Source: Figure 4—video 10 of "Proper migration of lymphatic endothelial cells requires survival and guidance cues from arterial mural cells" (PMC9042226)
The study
The authors use live imaging, cell ablation and inhibitors in zebrafish embryos to ask which cells and signals influence trunk LECs after they have reached the horizontal myoseptum.

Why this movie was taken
It is the vehicle (DMSO) control for embryos treated with SL327 (10 µM), a MEK inhibitor that blocks ERK activation. Treatment began at 51 hours post fertilization (hpf). Trunk overview, single panel, confocal z-stack projections of Tg(fli1a:nEGFP);Tg(-5.2lyve1b:DsRed2). fli1a:nEGFP marks endothelial nuclei; lyve1b:DsRed2 marks veins and lymphatics. The figure shows nuclei green and DsRed2 grey; here nuclei appear to be magenta and DsRed2 grey (inferred, no label). The printed clock, apparently h:min:s, runs from 00:00:00 to 17:32:53. The caption says imaging from 51 hpf, the figure legend says 57 hpf, so the starting age is uncertain. No scale bar is visible. No treatment label is printed; identification rests on file name and caption.

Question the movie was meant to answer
How do the lyve1b-positive cells and their nuclei behave over time (position, number, division, survival) with vehicle alone, for comparison with MEK inhibition?

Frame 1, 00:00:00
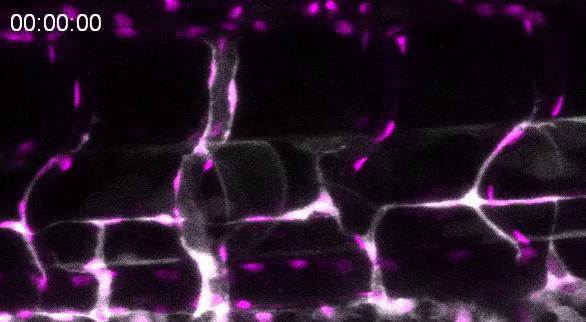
Trunk lymphatics in zebrafish arise from the posterior cardinal vein, the strongly lyve1b-positive vessel along the ventral edge. From other work, Vegfc–Flt4 signalling drives secondary sprouts out of this vein. Some sprouts join primary intersegmental vessels and make them venous; others send LEC precursors to the horizontal myoseptum. From there LECs migrate dorsally and ventrally, largely along arterial intersegmental vessels, and later connect into the thoracic duct and other trunk lymphatics. ERK acts downstream of Vegfc–Flt4, so this DMSO embryo shows how LECs move, divide and survive when MEK is not inhibited.

LECs have already reached the myoseptum and begun to leave it. Thin lyve1b-positive cells with fli1a-positive nuclei stretch along the midline, and several processes run dorsally or ventrally, probably tracking arterial vessels, whose nuclei are visible without clear DsRed2. One wide, lyve1b-positive vessel climbs from the vein to the dorsal vessel and is best read as a venous intersegmental vessel. Beside it, a lyve1b-positive stalk still links the vein to the myoseptal LECs, so separation from the parent vein looks incomplete there. The network is still patchy, with gaps between neighbouring LECs. A single frame cannot show which processes are advancing.

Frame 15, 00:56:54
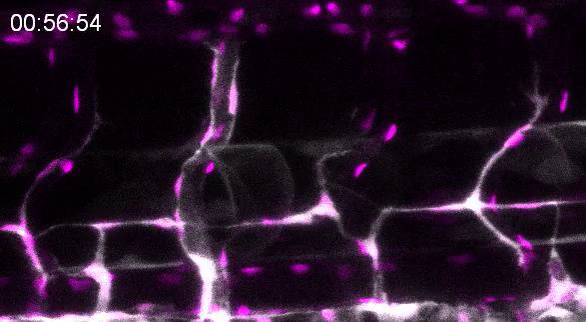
LECs are moving off the myoseptum by sending leading processes ahead of their nuclei. The clearest advance is in the dorsal LEC toward one end of the field. At first its tip splits near the top of the notochord, one arm running along that edge and a fainter one pointing dorsally. By 28 min the lateral arm is gone and the dorsal arm has lengthened into a branched tip, which then sends a fine filament farther toward the dorsal vessel. Its nucleus barely moves, so this is mainly protrusion, probably filopodial sampling followed by commitment to a path beside the intersegmental vessel.

At the opposite end, a process from a vein-linked stalk has extended to a ventrally directed LEC, whose upper nucleus has shifted ventrally. The two now appear to touch, although a projection cannot prove contact. Stalks still join the vein, and no LEC division or death is evident.

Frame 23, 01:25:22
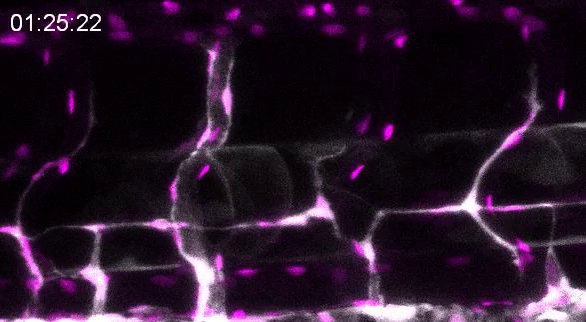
LECs in this control keep extending dorsally while most cell bodies hold position. The dorsal LEC at one end has drawn its splayed tip filopodia into a narrower, brighter shaft running toward the dorsal vessel, but its nucleus has hardly moved. This suggests that one filopodium is being stabilised and filled with cytoplasm after the earlier sampling, a guess since neither actin nor ERK activity is visible. At the opposite end, the dorsal LEC's thin tip also looks slightly longer.

LECs are also linking along the myoseptum. The process reaching from a stalk-connected LEC toward the ventrally directed LEC now meets its side, and the myoseptal strand reads more continuously past the venous intersegmental vessel. A nucleus at that crossing appears to have slid ventrally, although overlap of vein and LEC makes its identity uncertain.

The earlier contact with the vein-linked stalk persists, making a transient touch less likely. Stalks remain joined to the vein, and no division or death is evident.

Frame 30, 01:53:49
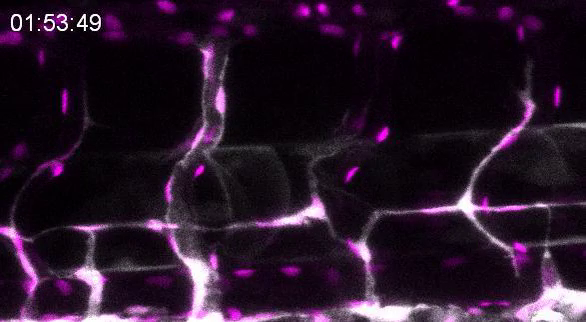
LEC nuclei are starting to follow the processes sent ahead of them. In both end dorsal LECs, where earlier notes saw mainly protrusion, the nuclear signal now reaches farther dorsally. One nucleus has stretched past the neighbouring rounded nucleus, probably arterial. The other extends up to the branch point of its process. This fits nuclear translocation along an established shaft, and stretching without division suggests passage through a narrow track.

The central LEC is probably sampling too. Its hooked process along the top of the notochord reaches closer to a presumed arterial intersegmental vessel. Two fine lyve1b-positive filaments lie dorsal to it; one was already faintly present at 00:28 and neither is clearly joined to the hook, so they may be filopodia or part of a separate, deeper cell. The first end LEC also bears a short side filopodium, so its path is still being explored.

A myoseptal nucleus above a vein-linked stalk has lengthened along the myoseptum, probably as that cell spreads. Stalks and LEC contacts persist, with no division or death evident.

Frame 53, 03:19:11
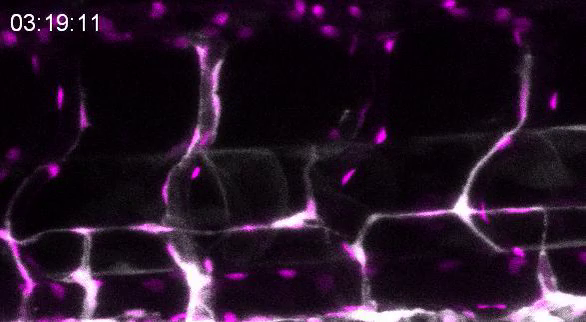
LECs are now moving their cell bodies into the paths they pioneered, which strengthens the earlier reading of nuclear translocation. On the branch nearest the first vein-linked stalk, the dorsal LEC's nucleus has by 02:22 slipped past the rounded, probably arterial nucleus to the process's former branch point, then largely holds there. That rapid shift then pause suggests saltatory movement. On the first-described dorsal LEC, at the other end, the nucleus has moved into the dorsal shaft, which is thicker and smoother. Its departure uncovers a compact nucleus at the bend that does not move with it and shows little DsRed of its own, so this is more likely an arterial nucleus under the shaft than a second LEC.

Exploration also involves pruning. Beneath that same branch, the ventral process loses its tip by 02:22, withdrawing from beside lyve1b-negative, presumed arterial nuclei. The central LEC's hooked process has thinned, leaving a fine filament near the intersegmental vessel whose link to it is unclear.

At the venous crossing, the nucleus has separated ventrally from the myoseptal strand, supporting the earlier slide. Stalks persist, with no clear division or death.

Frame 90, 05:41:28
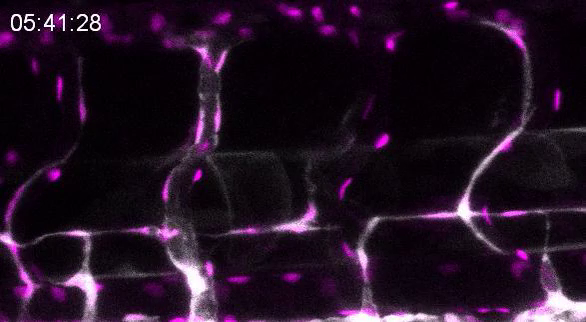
LECs are now completing the climb to the dorsal vessel. At one end, the dorsal LEC's tip first reaches the dorsal vessel and bends along it, then its nucleus leaves the shaft and arrives near the bend by 05:41, most of that move falling in the last half hour. The jump after a slow phase again suggests saltatory translocation. The compact nucleus lower on this shaft stays exactly where it was, which fits an arterial cell alongside rather than a second LEC in the track, so the leader seems to make this climb alone. At the opposite end, the tip lengthens with little movement of its leading nucleus, while nuclear signal enters the lower shaft at 05:41, probably a following LEC.

The central LEC's process is still there, and lyve1b-positive filaments lie farther dorsally beside the intersegmental vessel, although a gap remains possible between the two. Its bright body has slimmed, possibly as cytoplasm redistributes, while its fine link toward the neighbouring stalk is no longer clear.

At the venous crossing, myoseptal nuclear signal now appears as two parts: possible division, but overlap could explain it. Vein-linked stalks persist, with no clear death.

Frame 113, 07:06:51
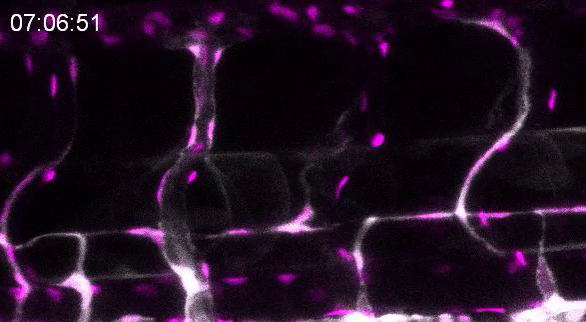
LECs are now relaying nuclei along paths that already exist. At the first-described vein-linked stalk, the nucleus above it stretches along the myoseptal bridge by 06:09, nears the ventrally directed LEC at 06:38, and has left the bridge by 07:06. The bridge stays continuous, so the touching processes probably serve as a track; the nucleus probably joined the adjacent strand, where overlap hides it. On the dorsal branch there, the leading nucleus climbs close to the dorsal vessel, with a follower in the lower shaft.

On the opposite branch, whose leader has reached the dorsal vessel, the first follower now enters: nuclear signal rises from the myoseptal junction at 06:09 and is stretched along the lower shaft by 07:06.

At the venous crossing, one of the two nuclear parts reaches a thin thread across the vein by 06:38, then pulls back, and the two lie as one body at 07:06, so overlap explains them as well as division. Beyond the opposite junction, a second myoseptal nucleus appears next to the edge of the field, which favours arrival from the neighbouring segment. Stalks persist, with no clear death.

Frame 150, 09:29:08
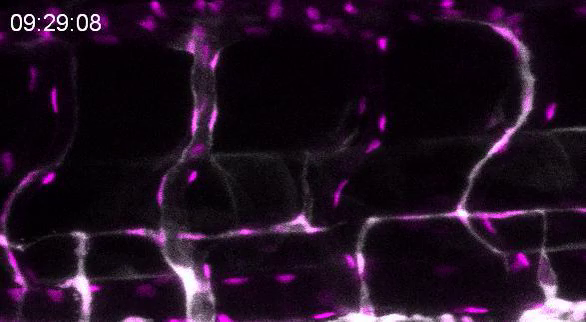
A follower LEC climbs the track opened by its leader and then probably divides inside it. On the branch that reached the dorsal vessel first, its nucleus clears the base of the shaft by 07:35 and passes the presumed arterial nucleus by 08:03. The cell body bunches at 08:32 and its nuclear signal lengthens along the upper shaft at 09:00. By 09:29 two nuclei lie there, one in the upper shaft and one beside the presumed arterial nucleus. No nucleus is seen entering the lower shaft between 07:35 and 09:29, so division is the likelier reading, although two nuclei travelling together cannot be excluded. A myoseptal LEC beside the junction also bunches at 08:32 and shows two nuclear signals by 09:29, a weaker candidate. On the opposite branch, the leading nucleus has left the shaft, probably into the dorsal vessel.

A lyve1b-negative, presumed arterial cell beside the central LEC probably divides too: its compact nucleus dims at 07:35, then resolves into two by 09:00.

At the venous crossing, a nucleus moves out across the vein along the strand from 08:32. The first vein-linked stalk turns beaded from 09:00 as its bridge fades. No LEC death is evident.

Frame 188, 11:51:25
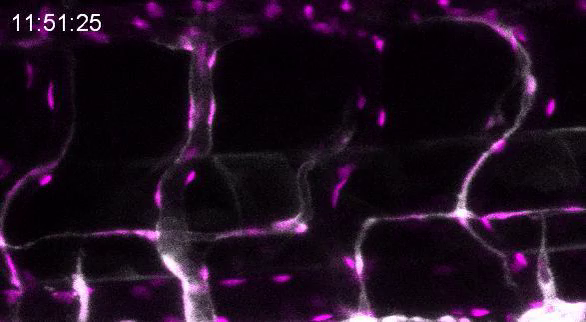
LECs are now separating from their parent vein. At the first vein-linked stalk, the junction with the myoseptal bridge narrows by 09:57 and shows a gap by 10:26; the stalk then shortens to a tapered spike, while the thin bridge above stays continuous. Near its base, the stalk's side arm breaks into bright lyve1b-positive granules between about 10:26 and 11:51. The stalk body persists, so this looks like loss of a process, with local fragmentation as well as retraction, and not clear cell death. The other stalks persist.

At the venous crossing, the nucleus that had moved out across the vein returns between 09:57 and 10:26, then lengthens along the strand: a round trip, not a one-way passage.

The central LEC withdraws its myoseptal tip by 10:26, and by the end its dorsal process appears to form a bent path to the presumed artery, although it may be meeting a separate lyve1b-positive cell there. Beside it, one of the two arterial nuclei moves ventrally. On the first completed dorsal branch, the two nuclei part: the upper climbs and settles in mid-shaft, while the lower stretches back toward the myoseptum by 11:51. Below that branch a ventral process extends.

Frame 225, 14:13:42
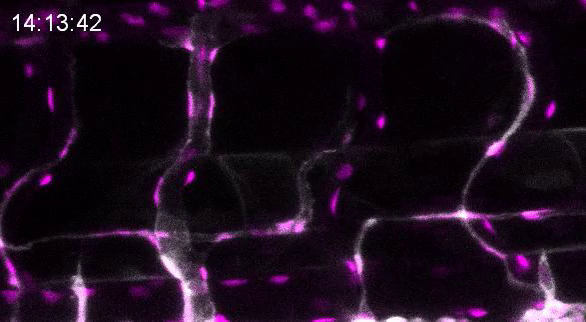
LECs are now separating from the vein at a second site while spreading along both dorsal and ventral paths. Beyond the first completed dorsal branch, the vein-linked stalk loses its thin link to the myoseptal strand by 12:19, then shortens to a spike while the strand persists. This repeats the earlier detachment, suggesting selective retraction rather than cell death.

The ventral process there is now being occupied: nuclear signal gathered on the ventral face of the junction enters the shaft by 13:16 and stretches along it by 13:45, while the tip curves round a presumed arterial nucleus toward the detached stalk. The source of this nucleus is unclear, but the myoseptal strand beside the junction is the likeliest. Above, the lower of the two follower nuclei, which had backed down the dorsal shaft, climbs again and bunches beside the presumed arterial nucleus by 13:45 as the shaft behind thins. The leading end spreads along the dorsal vessel to the next intersegmental vessel.

On the opposite dorsal branch, the long nuclear signal resolves into two at 12:48: one passes the rounded nucleus and climbs, the other stays below. Division or two overlapping LECs could explain this. The neighbouring myoseptal nucleus moves away from the first branch's junction and shortens. No clear LEC death is seen.

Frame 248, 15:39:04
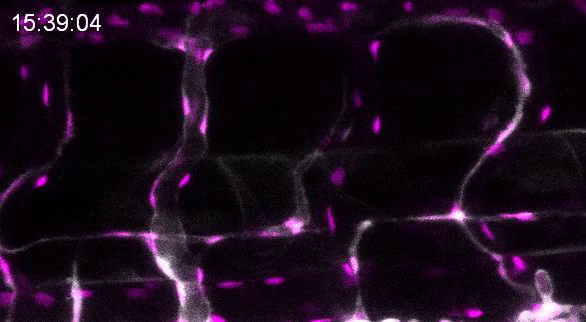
LECs keep feeding cell bodies into paths already laid down. On the ventral process, the nucleus that had stretched along the shaft now sits farther down beside the presumed arterial nucleus, with most of that shift by 15:10. Another nucleus nearer the junction lies off the process and has little DsRed; it has sat there for hours after sliding ventrally across the strand early on, so it is probably arterial, not a second LEC. The process still curves toward the base of the detached stalk. That stalk shortens from a spike to a rounded knob on the vein, which supports retraction into the parent vessel, with no fragmentation to suggest cell death.

Dorsally, new nuclear signal appears at the base of the first completed branch from 15:10, probably the next LEC to enter, while the follower above it lengthens upward. On the opposite branch the upper nucleus climbs past its former bend. The central LEC's nuclear signal compacts at the base of its dorsal process, whose thin tip can be followed farther dorsally along the presumed artery. Its body may be preparing to enter that path, though rounding before division is also possible. The myoseptal strand stays continuous across the vein, and no clear LEC division or death is seen.

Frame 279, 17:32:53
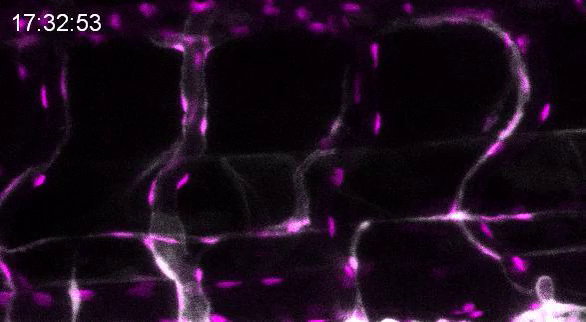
LECs can back up as well as advance along shared tracks. In the ventral process, the nucleus that had settled beside the presumed arterial nucleus withdraws towards the junction, mostly after 16:35, and ends stretched in the shaft above. The process beyond it thins but still reaches towards the rounded stalk remnant, so the earlier ventral advance was not a one-way commitment. The neighbouring myoseptal nucleus stretches back towards the junction by 16:35, then partly recoils, probably as the cell is pulled between two directions.

The opposite dorsal branch keeps advancing: its nucleus climbs close to the dorsal vessel. The central LEC's dorsal process brightens near the artery and now carries nuclear signal, although an overlapping arterial nucleus could contribute. Its basal nucleus lengthens again without dividing, so preparation for division now looks less likely. At the venous crossing, a nucleus stretches along the strand.

With vehicle alone, LECs remain motile to the end, with no clear LEC division or death here.

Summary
LECs that have reached the horizontal myoseptum extend thin processes dorsally and ventrally, probably guided by arterial intersegmental vessels, and then move their cell bodies along these processes. At 00:00 they form a patchy strand still joined to the vein by stalks. Over the first two hours processes advance while nuclei mostly hold position, with tips branching, pruning and thickening into shafts. From about 01:54 nuclei follow, often in rapid shifts between pauses. One leader's nucleus reaches the dorsal vessel by 05:41. A follower enters the same shaft from the myoseptum at 06:09, and by 09:29 two nuclei lie where it had bunched, probably by division. The opposite branch takes a similar course. The central LEC explores longer, withdraws its myoseptal tip by 10:26 and extends beside a presumed artery, possibly joining another lyve1b-positive cell there. Two stalks detach from the myoseptal strand (about 10:26 and 12:19) and shorten toward the vein, the first also shedding granules from a side arm, while another persists. LECs thus spread into longer dorsal paths while partly separating from their parent vein, but a gap beside the central LEC remains.

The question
The movie partly answers the question. Position is clear: with vehicle alone, LECs keep migrating throughout, with processes reaching the dorsal vessel and nuclei moving dorsally, along the myoseptum and, reversibly, back. Survival looks good: one stalk's side arm fragments, but no LEC visibly dies, although cells leave the field or disappear behind others. Division is probable in one LEC (09:29) and possible in others, but images 28 min apart catch no mitotic figure. Number remains uncertain, since at least one extra myoseptal nucleus arrives from the edge of the field. In the paper's SL327 overview on the same clock, no lyve1b-positive process reaches the dorsal vessel and the one long dorsal process shortens; that fits a need for MEK in migration but is one embryo each. In other work, SL327 for 12 h from 54 hpf lowered the number of myoseptal LECs (PMC6516831). ERK activity is not reported here. Speeds are nominal, because a close-up of the same branch stamps the same images 24 min apart, and DsRed signal falls about twofold, so slow dimming alone does not show thinning.

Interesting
1. LEC nuclei use shared tracks and reverse within them. One follower nucleus backs down the dorsal shaft by 11:51 and climbs again by 13:45, a ventral nucleus withdraws after 16:35, and a nucleus crosses the vein along the strand and returns by 10:26. Leaders may lay down paths that others reuse without fixed direction. Confidence is high for the reversals, moderate for separate cells. Photoconverting single LECs and adding a membrane marker would test this.

2. A follower probably divides inside the track: its body bunches at 08:32, two nuclei follow by 09:29 and then move apart, with no nucleus seen entering from below. Division may supply cells to the growing branch without further recruitment from the myoseptum. Confidence is moderate. Imaging every few minutes with a chromatin marker, with and without SL327, would test this and its need for ERK.

3. Two stalks lose their myoseptal link before shortening toward the vein (11:51, 14:13, 17:32). LEC–vein contact may be released selectively, perhaps under tension. Confidence is high for loss of the link, low for cause. Imaging VE-cadherin and laser-cutting intact stalks could separate junction loss from pulling.

